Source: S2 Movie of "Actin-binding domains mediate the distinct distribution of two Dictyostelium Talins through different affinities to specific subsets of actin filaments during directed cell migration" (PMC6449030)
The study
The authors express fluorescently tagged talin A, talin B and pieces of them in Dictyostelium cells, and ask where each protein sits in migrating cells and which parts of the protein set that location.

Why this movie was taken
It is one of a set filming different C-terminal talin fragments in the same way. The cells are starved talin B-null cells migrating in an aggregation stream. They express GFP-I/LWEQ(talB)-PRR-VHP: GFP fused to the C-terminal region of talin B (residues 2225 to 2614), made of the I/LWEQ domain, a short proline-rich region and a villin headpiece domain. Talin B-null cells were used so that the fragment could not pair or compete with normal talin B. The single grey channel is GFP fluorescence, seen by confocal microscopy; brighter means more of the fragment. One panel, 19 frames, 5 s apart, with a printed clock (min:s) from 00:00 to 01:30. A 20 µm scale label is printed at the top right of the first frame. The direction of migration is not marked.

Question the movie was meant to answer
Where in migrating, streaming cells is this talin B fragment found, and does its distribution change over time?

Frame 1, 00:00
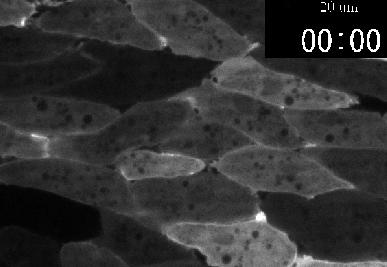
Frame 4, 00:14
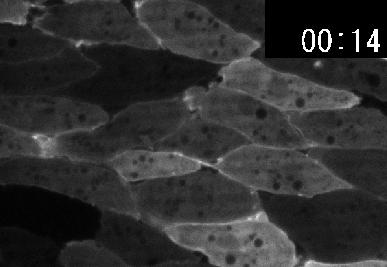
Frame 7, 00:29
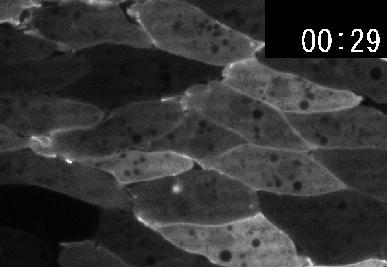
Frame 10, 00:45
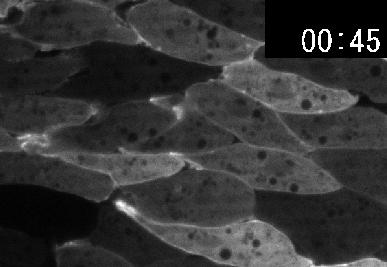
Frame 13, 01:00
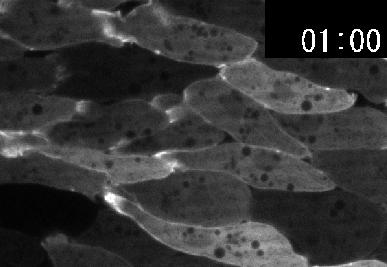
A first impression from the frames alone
Enrichment seems to move from rear tip to front within the same cells. Frames show both cells with bright right-hand (rear) tips early, strongest at about frames 2-8, and little front signal in the bright upper-stream cell. By frame 13 the uppermost cell has a strong front and a weak rear tip. The bright upper-stream cell builds its front patch from frames 13-19 while its rear has only a thin edge. In the study's companion movies I/LWEQ alone is brightest at trailing ends and PRR-VHP alone at leading tips. Inference: a fragment carrying both modules may be pulled to two competing sites, with the balance shifting as each cell polarises. The notes treat the rear tips only as exceptions, not as the first half of a switch. Alternative: a dim neighbour's front touches the rear tip.

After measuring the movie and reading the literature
Talin piece leaves rear tips, fronts brighten later
In 2 of 3 measured cells of one moving stream, a fluorescent talin B fragment clearly faded from a right-hand tip and brightened at the left front (weakly in the third); the two ends did not trade signal in the two cells where this was tested, and why it happens is untested.

The cause was not tested: no actin or myosin channel, no mosaic labelling, and extension compared with brightness in only one of three cells. What can be counted is this. Of three cells measured, two (the uppermost and the bottom cell) clearly lose signal at a right-hand tip and later gain it at the left end; the third, the bright upper-stream cell, does so weakly. The first reader's two cells thus split one clear, one weak.

In the uppermost cell the right tip falls from 2-3 times cytoplasm to 1.4-1.5, while the left patch rises from 1.3-1.7 to about 3; the tip is clipped by the clock in frames 5-11. In the bright cell a rim of about 1.6 becomes 1.4 and the front reaches 2 only late. The two ends do not trade signal: neither of the two cells tested shows anticorrelation (-0.08 for levels, -0.06 and +0.42 for changes). That meets the first reader's own refuting condition, so a shifting balance between two sites is not supported.

The stream is starting or speeding up. One of six tracked cells, the bright one, first shifts right and then left; three are nearly still until about frame 8, and two drift left throughout. In the bright cell, caps are brighter when their end moves outward (0.77 right, 0.58 left; one cell, autocorrelated frames). The bottom cell's patch appears as its left tip shoots out. I therefore favour a marker of protrusions, at 0.45.

Several measurements speak against that. The bright cell's left cap rose from 1.37 to 1.56 while withdrawing. The uppermost cell's interior moved left while its right tip stayed out, so the tip may be a stretched tail. Its brightness swung from 2.0 to 3.2 without measured tip movement. The bottom cell's corner faded before it withdrew. Neighbour overlap probably adds to the earliest patches, and the uppermost cell's front patch may belong to another cell (about 0.2), which would leave one clear case.

The source paper, the nearest I opened, reports this fragment at leading edges, in projections before cAMP and in retracting lobes. Both readings are built from those known behaviours. Only the time course in these few cells is new. None of four companion movies showed a comparable start-up, so repetition is untested.

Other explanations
1. Two competing sites (I/LWEQ rearward, PRR-VHP forward), or binding to retracting/stretched actin. For: S3 fragment at lagging edge and S4 fragment at leading edge in the paper; the fragment increases in retracting aspirated lobes (Fig 7F); B's left cap brightens while withdrawing in frames 1-8; U's tip may be a stretched tail. Against: right ends of U and B are dimmer once retracting, and the two ends vary independently in 2 of 2 cells tested, which is the first reader's own refuter. About 0.2; the balance-shift switch specifically about 0.12.
2. A dim neighbour's front adds the early rear-tip signal. For: U's frame 1-2 streak and D's corner lie on junctions; another bright front overlaps U at frames 12-16. Against: U's tip (frames 3-8) and D's corner (frames 4-7) are filled at their own cytoplasm level. About 0.15 as main cause; probably contributes in frames 1-3.
3. Focus or thickness change. For: single plane, tips round up. Against: U cytoplasm stable at 60-67, B 76-96 and ratios used. About 0.1. Remaining 0.1: other or mixed.
Separate caveat: U's front patch may not be U's (about 0.2). The strip behind it reads 43-50 in frames 16-19, like the left neighbour (43-50 before the patch reached it) and unlike U (60-66); but the patch grows from U's left border at frames 11-12. If it is not U's, clear cases fall to 1 of 3.

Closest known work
PMC6449030 (opened, text passages and figures): nearest. Same construct and movie; leading-edge placement, build-up in projections, transient cortical recruitment after cAMP, accumulation in retracting lobes. Left as new: only the rear-tip fading and later front gain in this movie (2 of 3 cells clear, 1 weak). 
PMC3199247 (opened, passages): Dictyostelium actin/PTEN patterns undergo repeated symmetry breaking before front-to-tail polarity returns. Same kind of event, but single cells recovering from actin depolymerisation, not streams or talin. 
PMC3192770 (abstract only): myosin II motor domain prefers stretched rear actin; background to rival 1. 
PMC11495937 (abstract only): confined cells reverse by polymerising actin at the new front; not talin.

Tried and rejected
Windowed phase-correlation medians were too near zero to use; cell ends and templates were tracked instead, and whole-frame correlation showed leftward drift accelerating late. A crude end-cap measure for B lost the left edge and was replaced. D's tip position has a bad value at frame 5. Template tracks differ within one cell (B windows) and may follow moving vacuoles. Patch-area counts rose in the main movie (3303 to 5610 px) but say nothing of front versus rear. S1 top cell: rear/body 0.79-1.08, no lasting rear enrichment, though the window can include other cells. S4: the printed label 'rear(bottom)' is wrong; cells move down, so that end (2.0-3.0) is the front, and the other end falls from 1.7 to 1.0 as the image apparently loses focus. Extension-brightness test not run for U or D: U is clipped by the clock, D's corner was not tracked. Searches 26-29 and 33-35 found no report of a talin B fragment changing ends.

